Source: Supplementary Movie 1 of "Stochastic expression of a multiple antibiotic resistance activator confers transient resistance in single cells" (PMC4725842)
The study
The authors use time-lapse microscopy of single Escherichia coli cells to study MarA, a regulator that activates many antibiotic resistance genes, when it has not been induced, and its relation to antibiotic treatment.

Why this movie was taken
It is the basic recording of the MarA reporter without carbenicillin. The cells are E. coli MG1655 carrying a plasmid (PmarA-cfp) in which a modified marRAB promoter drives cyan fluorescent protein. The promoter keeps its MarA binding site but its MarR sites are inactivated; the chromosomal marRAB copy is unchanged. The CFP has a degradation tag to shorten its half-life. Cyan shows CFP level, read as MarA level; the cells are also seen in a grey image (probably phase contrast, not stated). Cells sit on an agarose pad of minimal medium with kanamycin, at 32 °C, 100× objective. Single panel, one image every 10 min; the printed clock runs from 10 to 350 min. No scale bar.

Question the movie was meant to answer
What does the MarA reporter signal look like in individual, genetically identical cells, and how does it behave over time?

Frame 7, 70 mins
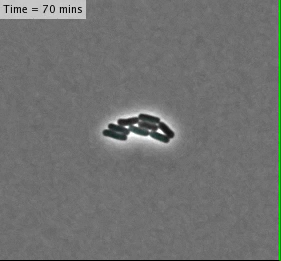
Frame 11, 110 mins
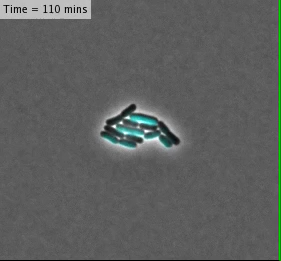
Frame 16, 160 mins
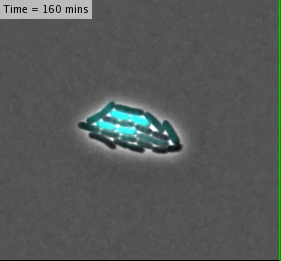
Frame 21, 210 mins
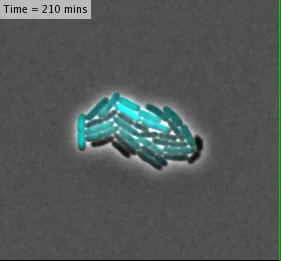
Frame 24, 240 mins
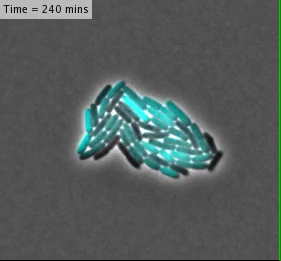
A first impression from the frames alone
Strongly labelled cells appear to elongate and divide more slowly than dark relatives. Seen: the two brightest cells of the eight-cell generation elongate least (about 35-45% over 70-110 min, against about 55-80% in relatives) and divide last (about 140 and 150 min). Two later bright cells take about 100-110 min to divide, against about 40-75 min in several dark edge cells. Known: strong MarA-family activity can cost growth, and slow growth concentrates a protein by diluting it less. Inference: basal MarA level and growth rate may be coupled cell by cell without inducer, which could matter for later antibiotic survival. High plasmid copy number, giving both burden and more CFP, is a third explanation. The few examples were picked by eye.

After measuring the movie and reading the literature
Two brightest reporter lineages slowed for a while
In one E. coli colony, the two of eight cell lineages that lit up most strongly with the resistance-gene reporter also lengthened least and divided last between 70 and 140 minutes, but a third lineage brightened later without being unusually slow, the link across all cells is weak, and its cause and direction are untested.

First, what could not be tested: no drug-free movie of the delta-marRAB or Plac-cfp strain, and no second drug-free colony, is supplied. Whether MarA causes anything here is therefore open.

What is seen: of eight sister lineages at 70 min, the two that become brightest lengthen 1.5- and 1.7-fold by 140 min, while the other six lengthen 1.9- to 2.6-fold. The same two divide last. A dim lineage lying between them grows 2.55-fold, so position is not the cause. As cyan falls after 170 min, both grow about like the others. In two later sister pairs, picked by the first reader, the brighter sister divides later.

What speaks against it: in the first reader's own 70-110 min window only one of the two bright lineages is slow by length; the other grows 55%, in mid-field, while already brightening. A third lineage passes mean cyan 100 at 180-200 min with middling growth. The first reader's percentages are thus only partly borne out.

Across all cells to 280 min, elongation and CFP at the end of the window correlate at about -0.25 to -0.28, without depending on the two bright lineages, and negatively in 17 of 19 frames. Yet for CFP just after the window only 5 of 8 lineages are negative, and area measures give smaller values.

Direction is unresolved. Pooled, CFP before a window hardly predicts growth while CFP after it does, as reduced dilution would give. But the difference is not firm when whole lineages are resampled, CFP at window start is itself weakly negative, and one bright lineage brightens before it slows. Dilution accounts for at most about 1.5-fold of the 4- to 9-fold brightness in the two lineages, which hold about three times or more the total CFP of any other. I infer extra production, or less degradation, coinciding with slow growth. A passing physiological state is my best guess; coincidence, MarA cost and plasmid copy number remain.

Under carbenicillin, growing cells show no relation (n=13-16), and over all cells the sign is opposite, because 5 of 21 cells, all nearly dark, do not grow.

The source text, captions and Figs. 1 and 4 do not set growth against CFP; supplementary text from its Fig. 4 on was not seen. The nearest opened paper shows slow growth with RpoS pulses in far more cells and with gene tests. What remains new is a similar coincidence for a MarA-promoter reporter in two lineages of one colony.

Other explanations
1. Coincidence of production bursts with ordinary growth variation, plus dilution: about 22%. For: weak r, no production-growth link, clone 2 brightens without being slow. Against: the two brightest being the two slowest of 8 has chance 1 in 28, but the case was picked by eye.
2. MarA or its regulon slows growth: about 13%. For: clone 6 brightens before slowing, r=-0.80 within it, weak negative start-CFP correlation. Against: pooled CFP before a window hardly predicts growth; clone 1 has the opposite sign (+0.27, n=13); growing Movie 2 cells show nothing. Chromosomal MarA is not measured.
3. High plasmid copy number giving burden and CFP: about 10%. The plasmid has a low-copy SC101 origin. Not testable here; the rise and fall within about 100 min is mild evidence against.
4. Position or segmentation artefact: about 5%. Against: division order is visible unsegmented and clone 3 is a dim neighbour. For: halo-biased area and whole-pixel lengths.

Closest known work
PMC6297224 (opened, passages), nearest: noisy RpoS pulses in E. coli, strongly anticorrelated with growth rate in hundreds of mother cells, with mutual inhibition and RpoS concentrated by reduced dilution. Same: spontaneous stress-regulator pulses with slow growth. Different: RpoS (bolA reporter), gene tests done. Left as new: only that a PmarA-cfp reporter shows a similar coincidence in two lineages of one colony.
PMC6624276 (opened, passages): same laboratory; several reporters including inaA and rob forecast carbenicillin death time, and slow growers survive longer. In the passages seen, growth is not set against marA-promoter level.
PMC5257004 (opened by keyword, no match for growth terms): MarA and its targets in single cells.
PMC3784492 (abstract opening only): model of stochastic MarA pulsing.
PMC6192656 (abstract opening only): model of expression-growth cross-correlations.

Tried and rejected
First segmentation over-split; a slow merging version returned nothing; a faster one was used. Flow tracking ran out of time at frame 14 and was redone on crops. Clone 3 lost some cells to an unlabelled track after 160 min, so its later totals are not used. Colony depth did not explain the relation (partial r -0.25, -0.28). End-of-window CFP shares length error with growth, so CFP outside the window was used and whole clones resampled; this removed a firm claim on direction. My earlier wording that brightness does not slow growth was withdrawn, since clone 6 brightens before it slows. Division times were read by eye only. Movie 3 was not tracked.

